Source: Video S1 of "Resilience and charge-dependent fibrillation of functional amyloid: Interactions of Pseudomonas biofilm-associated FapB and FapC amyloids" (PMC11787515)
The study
The authors purify histidine-tagged FapB and FapC of Pseudomonas aeruginosa PAO1, made in E. coli, and test in vitro how each forms amyloid fibrils, alone and in the presence of the other. There are no cells in the movie, only protein in solution.

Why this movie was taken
To watch the two proteins together when both start as fresh, monomeric samples (about 0-1 h incubation), mixed 1:1 at 50 µM, pH 7, 37 °C. FapC carries Cyanine5 (shown green) and FapB carries Cyanine3 (shown red); yellow/orange means both signals overlap. Single merged panel, confocal, 100x objective, focused on the bottom of the well. The authors call visible foci aggregates, because resolution cannot separate fibrils from less ordered material. Cyanine5 can photobleach; the methods say time-lapses were bleach-corrected. Printed clock (read as h:min:s) runs from 1:00:00 to 21:40:00; frame interval not stated. Scale bar 20 µm.

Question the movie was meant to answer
When and where does the signal of each protein appear, and how do the positions of the two signals relate over time?

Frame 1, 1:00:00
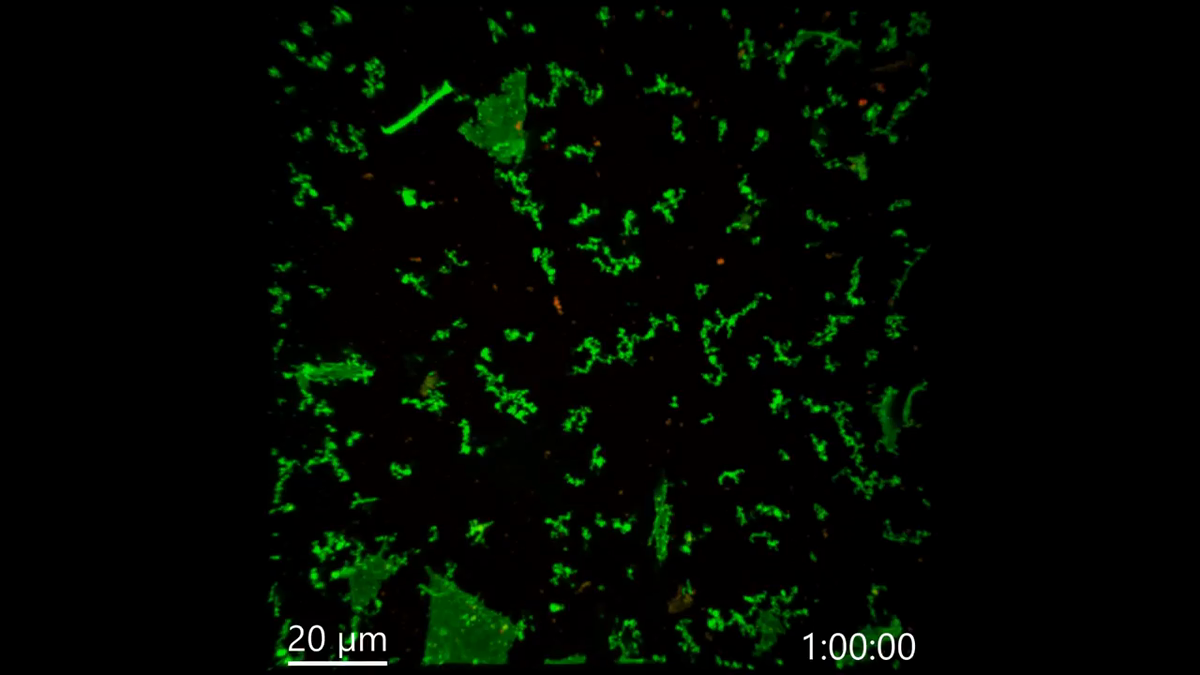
FapC and FapB are secreted subunits of the functional amyloid that strengthens *Pseudomonas* biofilms. In cells, FapC forms most of the fibril, while FapB is a minor component thought to nucleate it. Amyloids generally assemble when monomers form rare nuclei, which then elongate by templating further monomers, often helped by secondary nucleation or fragmentation. Here the purified proteins start together as equal amounts of fresh monomer, without export machinery or chaperones, so the experiment tests whether FapB assembles first and seeds FapC, whether FapC leads, or whether each goes its own way.

By 1 h, FapC has already aggregated widely at the well bottom, so its first assembly was missed. It forms branched chains of small clumps, some about 20 µm long, which suggests small aggregates sticking together, plus a few rods and broad, dimmer sheets, perhaps surface-adsorbed films. FapB appears only as sparse, small foci. Most sit apart from the FapC chains, although a few lie on sheets, and their mixed hue suggests that many contain some FapC signal too. The FapC chains show almost no FapB signal, so visible FapB foci do not mark their origins, but small or dim FapB nuclei could escape detection. Most FapB is probably still soluble, too dilute to show against the dark background.

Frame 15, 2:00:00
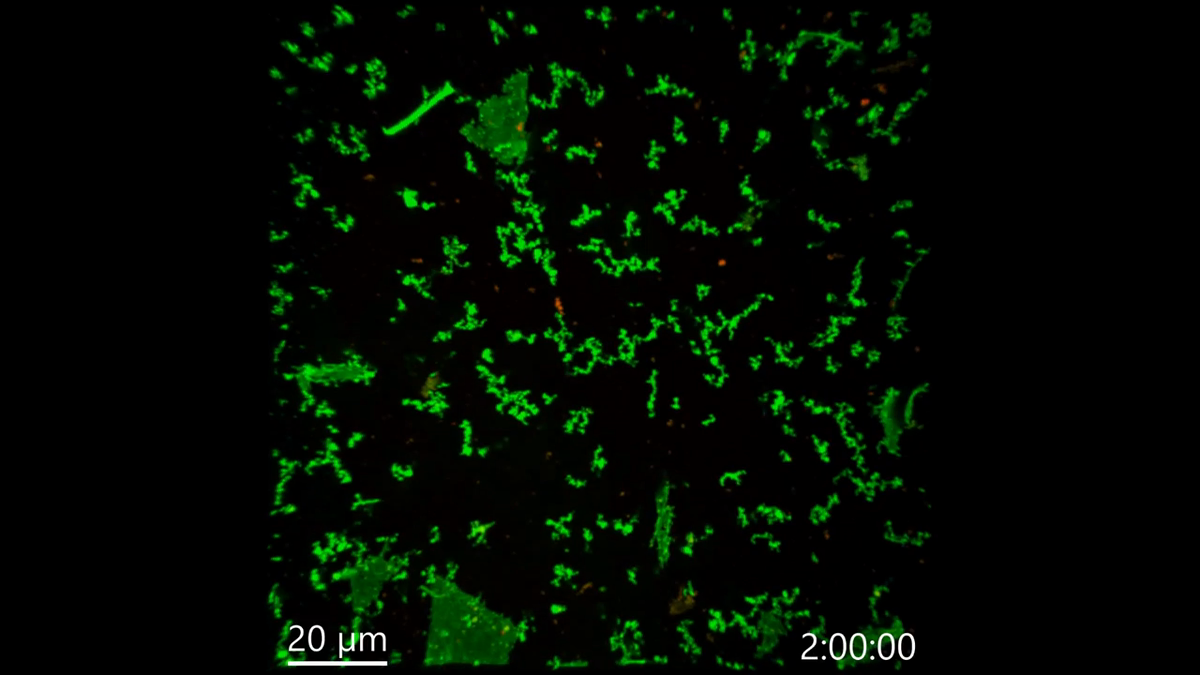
FapC keeps accumulating on the well bottom, mainly as whole new clusters rather than by thickening of the old ones. Several branched clumps, many roughly 5-10 µm across, now occupy bare surface or bridge gaps, for instance beside the chain below the upper sheet and at the end of the long central chain. Most earlier chains, rods and sheets keep their shape and place, so they are firmly attached. This pattern favours FapC aggregates forming in solution, then settling and sticking, over slow elongation from fixed seeds. Fast growth on the surface within the hour remains possible, because no intermediate stage is visible.

FapB barely changes: the same foci persist, without clear growth or brightening. One new FapC branch ends against a FapB focus, but other additions arise with no visible FapB nearby, so this contact may be chance. FapC is thus still assembling while FapB adds little detectable aggregate, and visible FapB foci are not acting as general nucleation sites.

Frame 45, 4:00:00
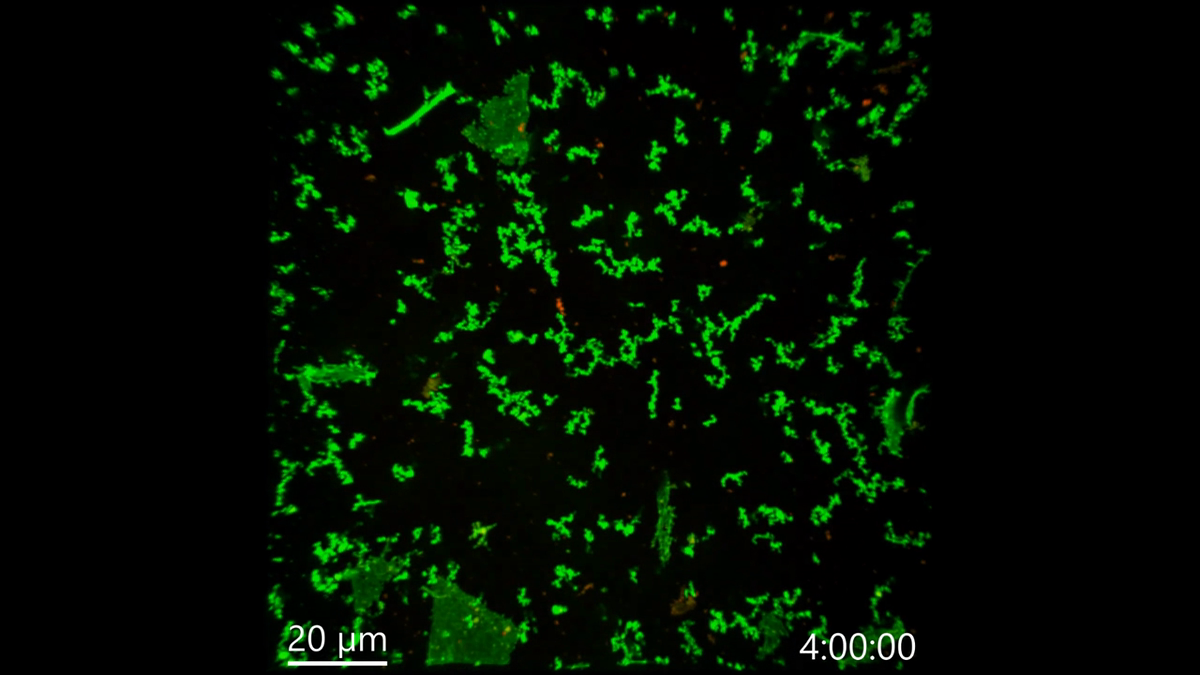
FapC reaches the surface more slowly than in the first observed hour, and unevenly. Newly covered area falls from about 235 µm² between 1:00 and 2:00 to about 35 µm² in the next hour, then doubles to about 70 µm² in the hour to 4:00. Nearly all older chains, rods and sheets keep their outline. By 3 h, a fine, dimmer FapC extension has joined a clump left of the central chain, and a compact clump has settled on bare surface well to the right. By 4 h, a larger branched mass has appeared between the rod and the long chain, linking onto an older clump below it. Their patchy arrival again favours whole aggregates landing and sticking over growth from every existing end. FapC monomer or floating aggregates may have thinned out, but a few large pieces dominate the count, so chance matters too, and neither pool is visible here.

FapB foci persist without clear growth, and the new FapC masses carry no obvious FapB signal. Settled FapC is therefore not detectably recruiting FapB or triggering its aggregation yet; FapB may still be in a lag phase, probably mostly soluble.

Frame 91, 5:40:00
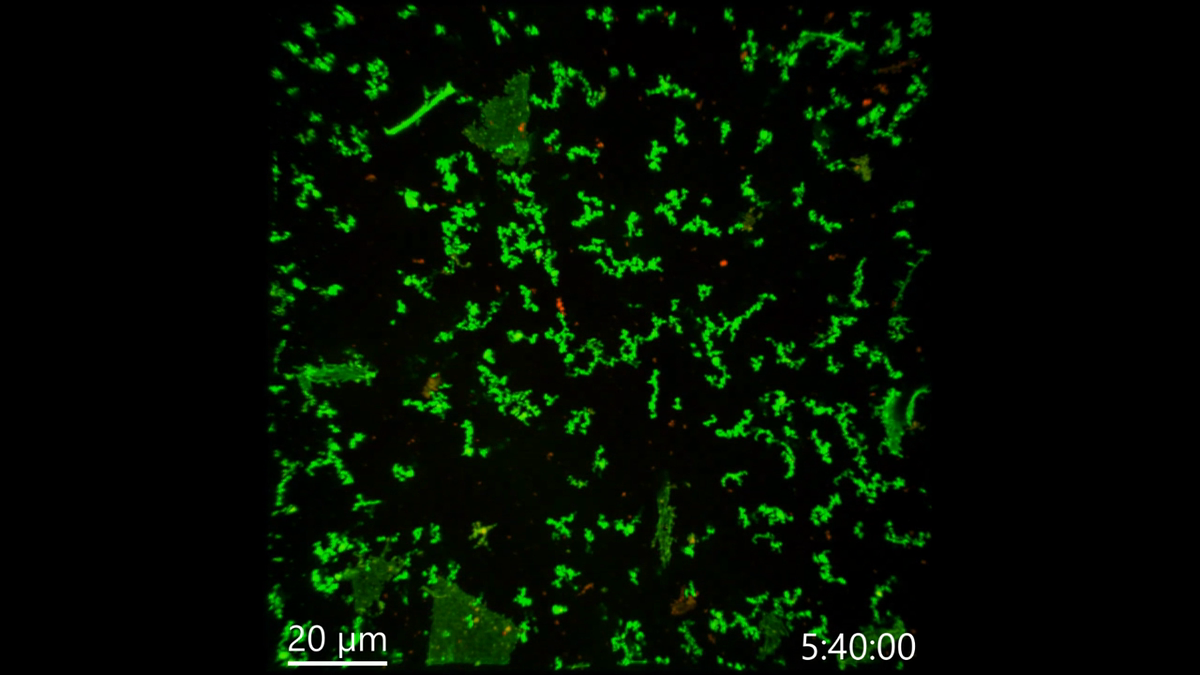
FapC is still delivered to the surface in whole pieces. A branched chain 15-20 µm long, nearly free of FapB signal, appears between 5:00 and 5:20, and another clump lands beside a small FapB focus by 5:40. Such sudden arrival supports assembly in solution followed by settling. Not every piece sticks: a small FapC clump near the right edge at 5:20 is gone by 5:40.

FapB signal now begins to rise on FapC that settled earlier. Parts of several old clusters become mixed by 5:40, including the lower end of the chain beneath the upper sheet and the clump left of the central chain, while their outlines hold. FapB may be adsorbing, nucleating on FapC surfaces or landing as tiny aggregates, or these patches may have been richer in FapB all along. FapC on the old clusters has also just begun to dim, by about 4%, as images start to come every 20 minutes instead of hourly. Light is therefore a rival cause: bleaching Cyanine5 can brighten nearby Cyanine3 by relieving energy transfer, or leave a product seen in its channel (PMC2571114). The older FapB foci brighten slightly but keep their size and place.

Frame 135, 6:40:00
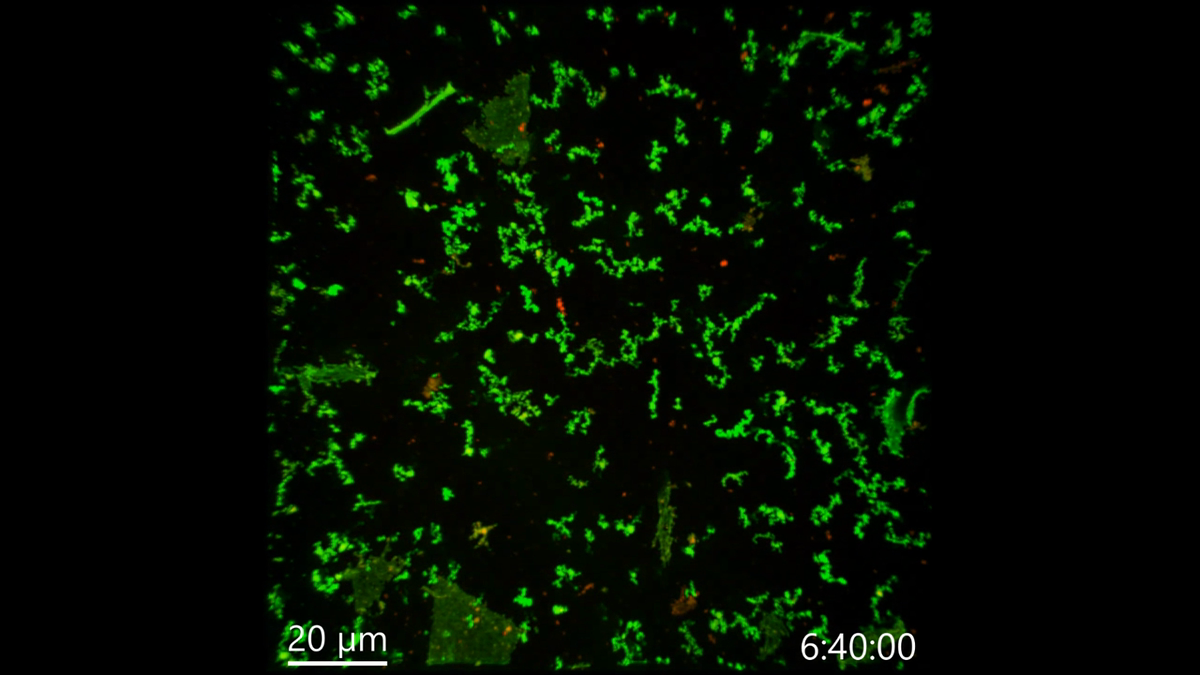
FapB signal keeps rising on settled FapC and now spreads to almost all of the older material. The slender rod and broad sheets shift further toward overlap. So do patches of the branched cluster below and left of the central chain, and the star-shaped clump between the lower sheet and that cluster, which already carried extra FapB signal at 1:00. Outlines hold throughout, so any FapB gain would be a coat on, or binding within, existing FapC rather than new structure. However, the same structures have lost about a sixth of their FapC signal since 5:00, though none has shrunk. The rise therefore comes together with Cyanine5 loss and cannot by itself be read as FapB arriving. Separate FapB foci brighten modestly and keep their size.

FapC still arrives in whole pieces: a clump joins the lower end of the chain beneath the upper sheet by 6:00, an isolated one settles by 6:20, and two join clusters toward the lower right by 6:40, the larger covering about 10 µm². All start nearly free of FapB signal. That fits FapB joining after FapC lands, but also a newly landed piece that has received less light.

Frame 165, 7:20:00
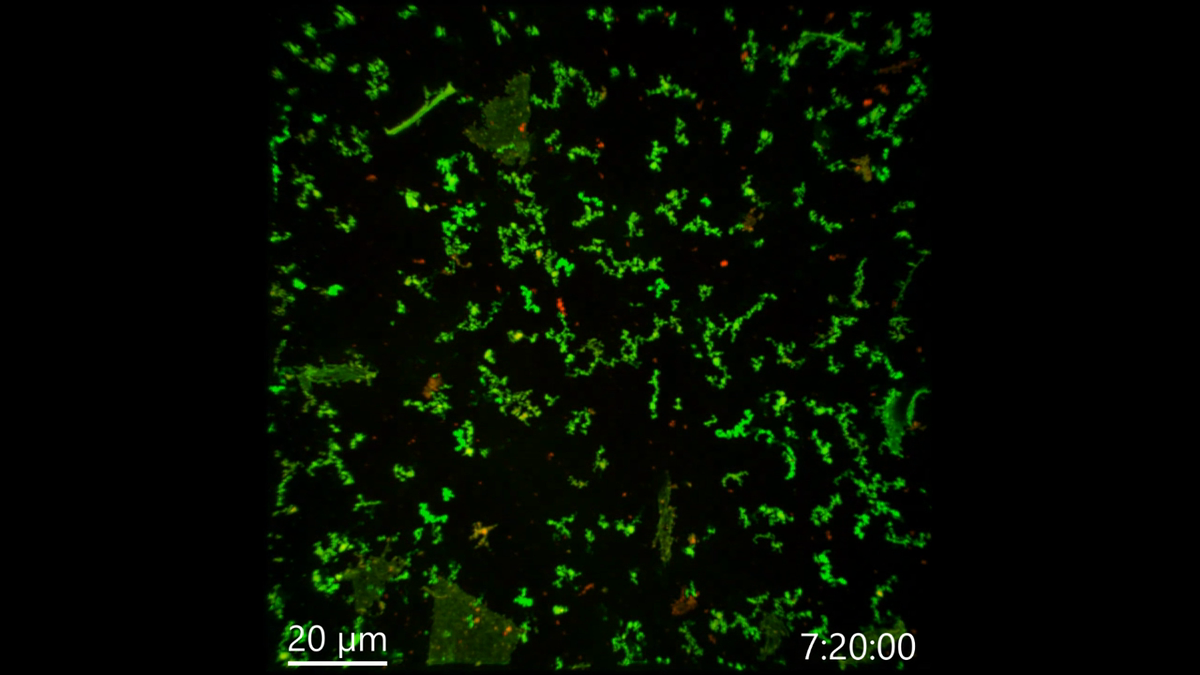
FapC delivery to the surface picks up again, still as preformed clusters. By 7:00 a compact mass has joined the small clump below the branched cluster, and others have appeared above the right arm of the central chain and beside the mixed clump near the right edge. By 7:20 further masses have landed left of the star-shaped clump and along the left edge, where one extends an older chain. Each 20 minutes now adds about 28 µm² of new FapC, more than at any step since 5:20. Since landing clusters often touch older ones, sticking between aggregates probably builds part of the branched network.

FapB signal continues its slow gain on settled FapC: the sheets, the rod and the star-shaped clump shift further toward overlap, with outlines unchanged, while their FapC signal falls. The newcomers carry almost no visible FapB, even against older, more mixed material. This fits FapB joining after FapC settles, but the newcomers are also brighter in FapC, as less-bleached Cyanine5 would be, so light-driven dye change explains the difference equally well. Separate FapB foci stay in place, giving no sign that they seed FapC.

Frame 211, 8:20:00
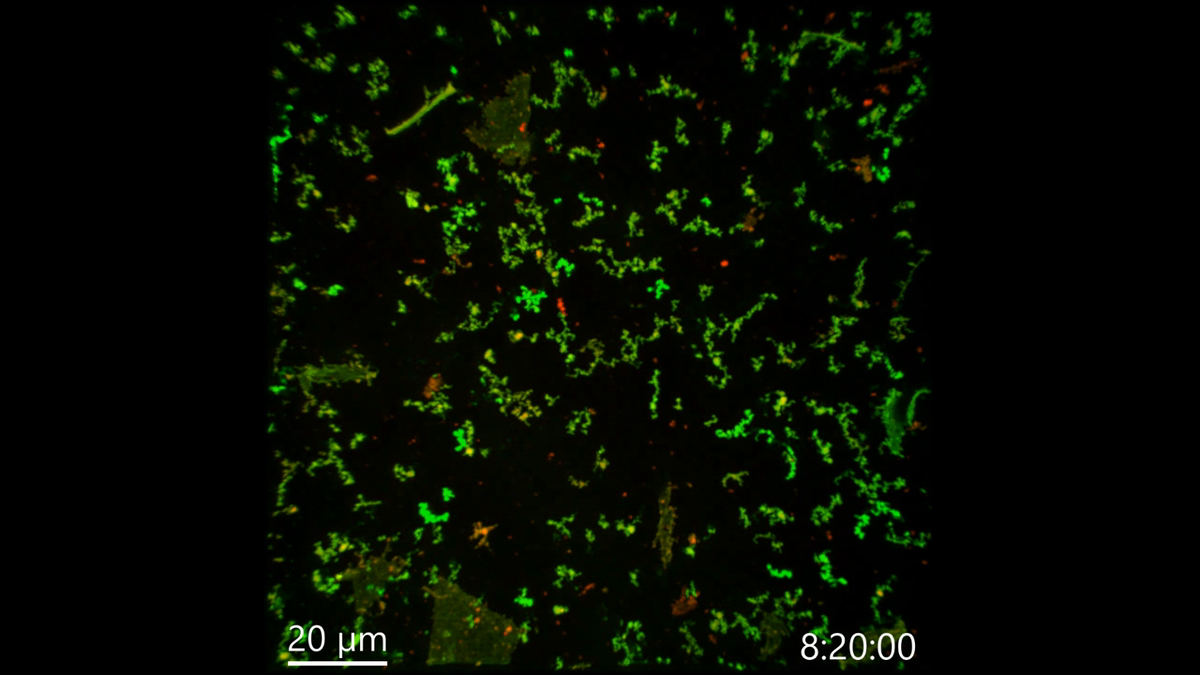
FapC still reaches the surface as preformed clusters, even more than eight hours in, so assembly in solution or a stock of floating aggregates has not run out. Between 7:40 and 8:00 a branched mass joins the clump left of the elongated FapB focus at the top of the central chain. By 8:20 smaller pieces have landed near the upper end of the rod, above the chain beside the upper sheet, and on bare surface toward the lower right. None carries obvious FapB signal. The FapB focus near the new mass does not change, so that proximity gives no evidence of seeding.

Settled FapC keeps shifting toward FapB, most clearly in the rod, the narrow lower sheet and the star-shaped clump, and now along much of the central chain. The FapB signal itself rises, but the same structures have lost nearly 40% of their FapC signal since 5:00 without shrinking. Two readings remain: FapB is binding or templating there, or bleaching Cyanine5 is unmasking FapB already inside the aggregates or leaving a product that shows in the FapB channel. The tight coupling of gain and loss makes the second at least as likely.

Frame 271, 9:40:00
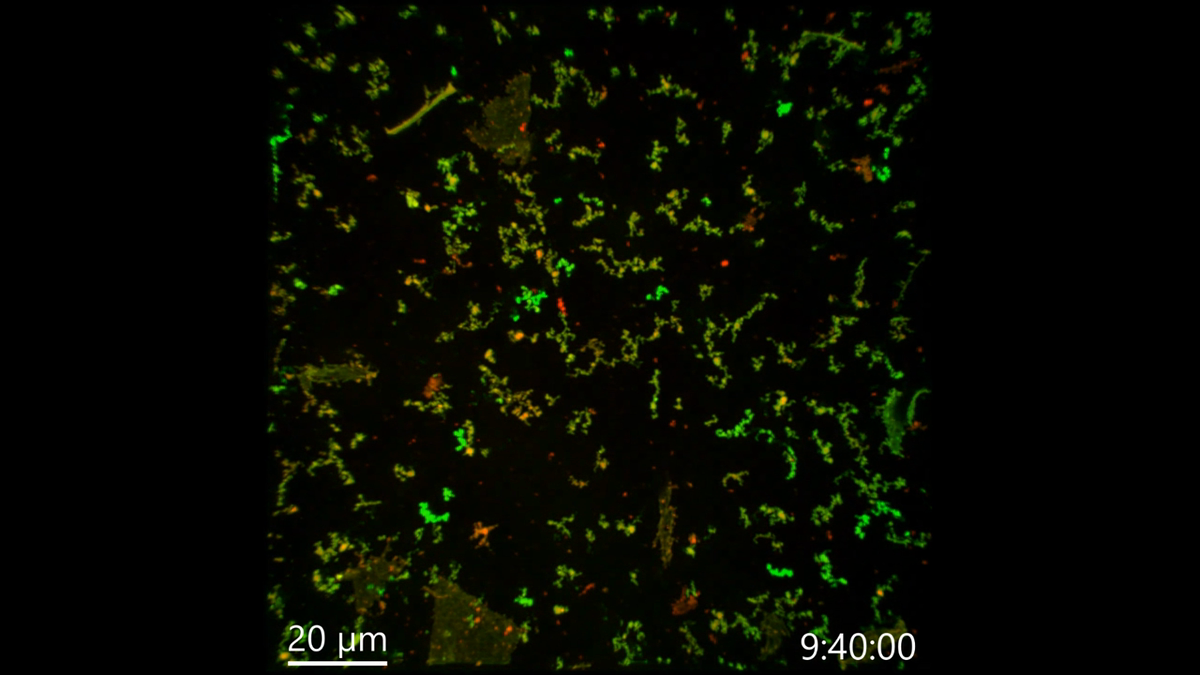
FapC delivery to the surface has slowed, while the shift of settled FapC toward FapB becomes nearly general. The one clear arrival is a compact FapC mass that lands on bare surface toward the upper right by 8:40, with no FapB focus touching it, and then keeps its size for an hour. Such sudden appearance without later growth again fits assembly in solution followed by settling. The clump above the right arm of the central chain changes posture between 8:40 and 9:40 without growing, so a landed aggregate can stay loosely held and pivot for two hours. Earlier lulls ended, so this one need not mean that FapC is exhausted.

Most older chains across the middle of the well bottom now carry mixed signal, with outlines unchanged, whereas the masses that landed around 7:20-8:00 remain mostly FapC. FapB binding to FapC would therefore have to take hours. But the old chains have lost half their FapC signal, and the shift is smooth and broad, weaker toward the right edge where FapC also fades least, as expected from uneven light. Separate FapB foci stay static, so no independent FapB growth is detectable.

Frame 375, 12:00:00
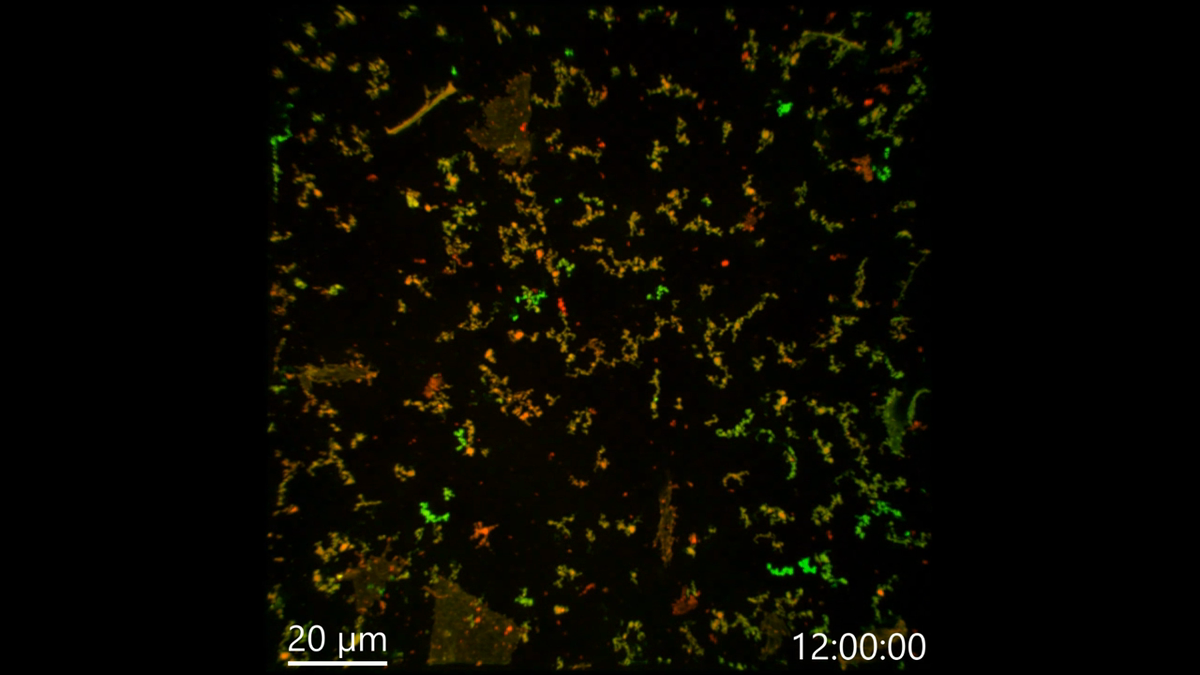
FapC delivery to the surface has almost stopped. The one clear arrival is a compact FapC mass that lands by 10:20 against a bright cluster toward the lower right. By 10:40 it has swung to a new angle, and by 11:00 it has turned again and nearly bridges to the next cluster, where it stays. It carries no obvious FapB. A landed aggregate can thus pivot before it locks in place, so sticking between FapC aggregates still explains how the network joins up. The floating stock is probably thinning, though earlier lulls ended.

Settled FapC moves further toward FapB, smoothly and with outlines unchanged: the rod, sheets and most central chains are now dominated by FapB signal, while those toward the right edge lag. Masses that landed around 7:20-8:00 follow the same course later: near the central chain their FapC fades by about a quarter after 9:40 while their FapB signal doubles. Each piece thus seems to start its own course on landing. Aggregates that had floated among soluble FapB for hours would be expected to carry a coat already, so light-driven dye change explains this better than slow coating. It cannot show whether FapB lies within the FapC chains. Separate FapB foci remain static.

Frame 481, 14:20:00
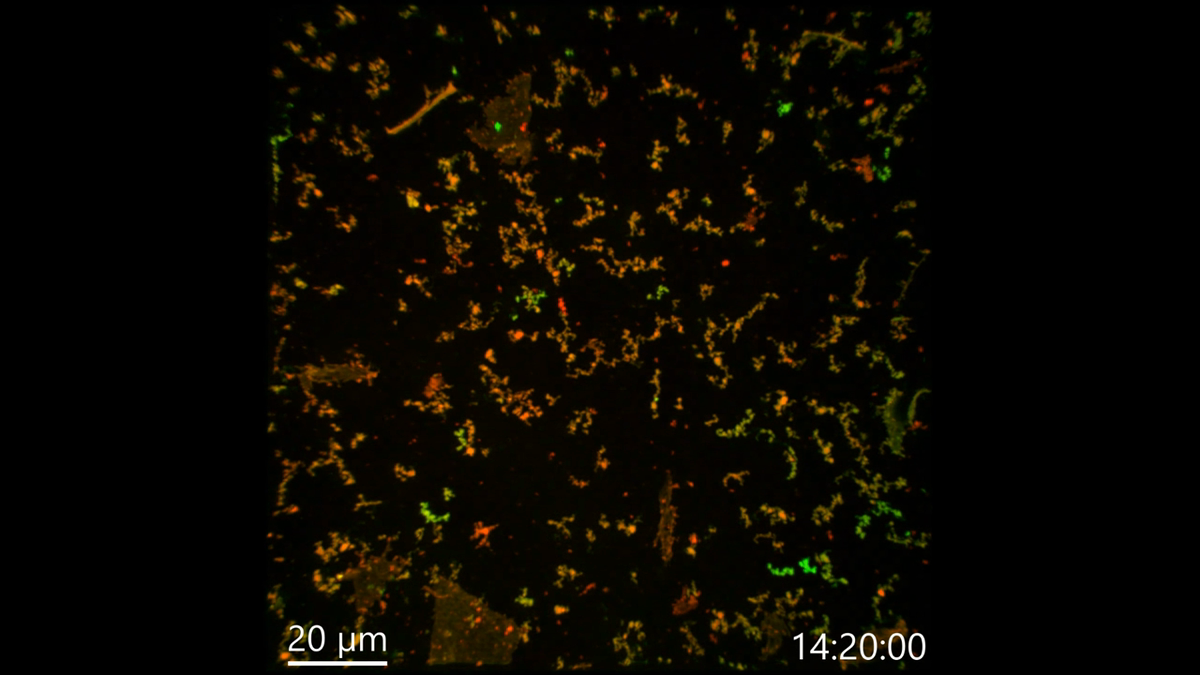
FapC assembly on the well bottom is nearly at a standstill: the only clear newcomer in over two hours is a compact FapC clump, about 2 µm across, that appears on the upper sheet between 13:40 and 14:00. Existing chains, rods and sheets neither grow nor detach, so the settled network is stable and little floating FapC probably remains.

The newcomer shows strong FapC signal and no obvious FapB beyond that of the sheet beneath it, although it has been in the mixture for up to 14 h. If it formed early, time with soluble FapB was not enough to coat it; it may also have formed recently. Meanwhile, the masses that settled around 7:20-8:00 near the central chain dim in FapC by about a fifth and gain FapB signal by a third to a half since 12:00, following the older chains without gaining size. The delay follows time since landing rather than time in the mixture, which favours light-driven dye change, with slow FapB binding on the surface still possible. Separate FapB foci stay static, and none marks a site of new FapC growth.

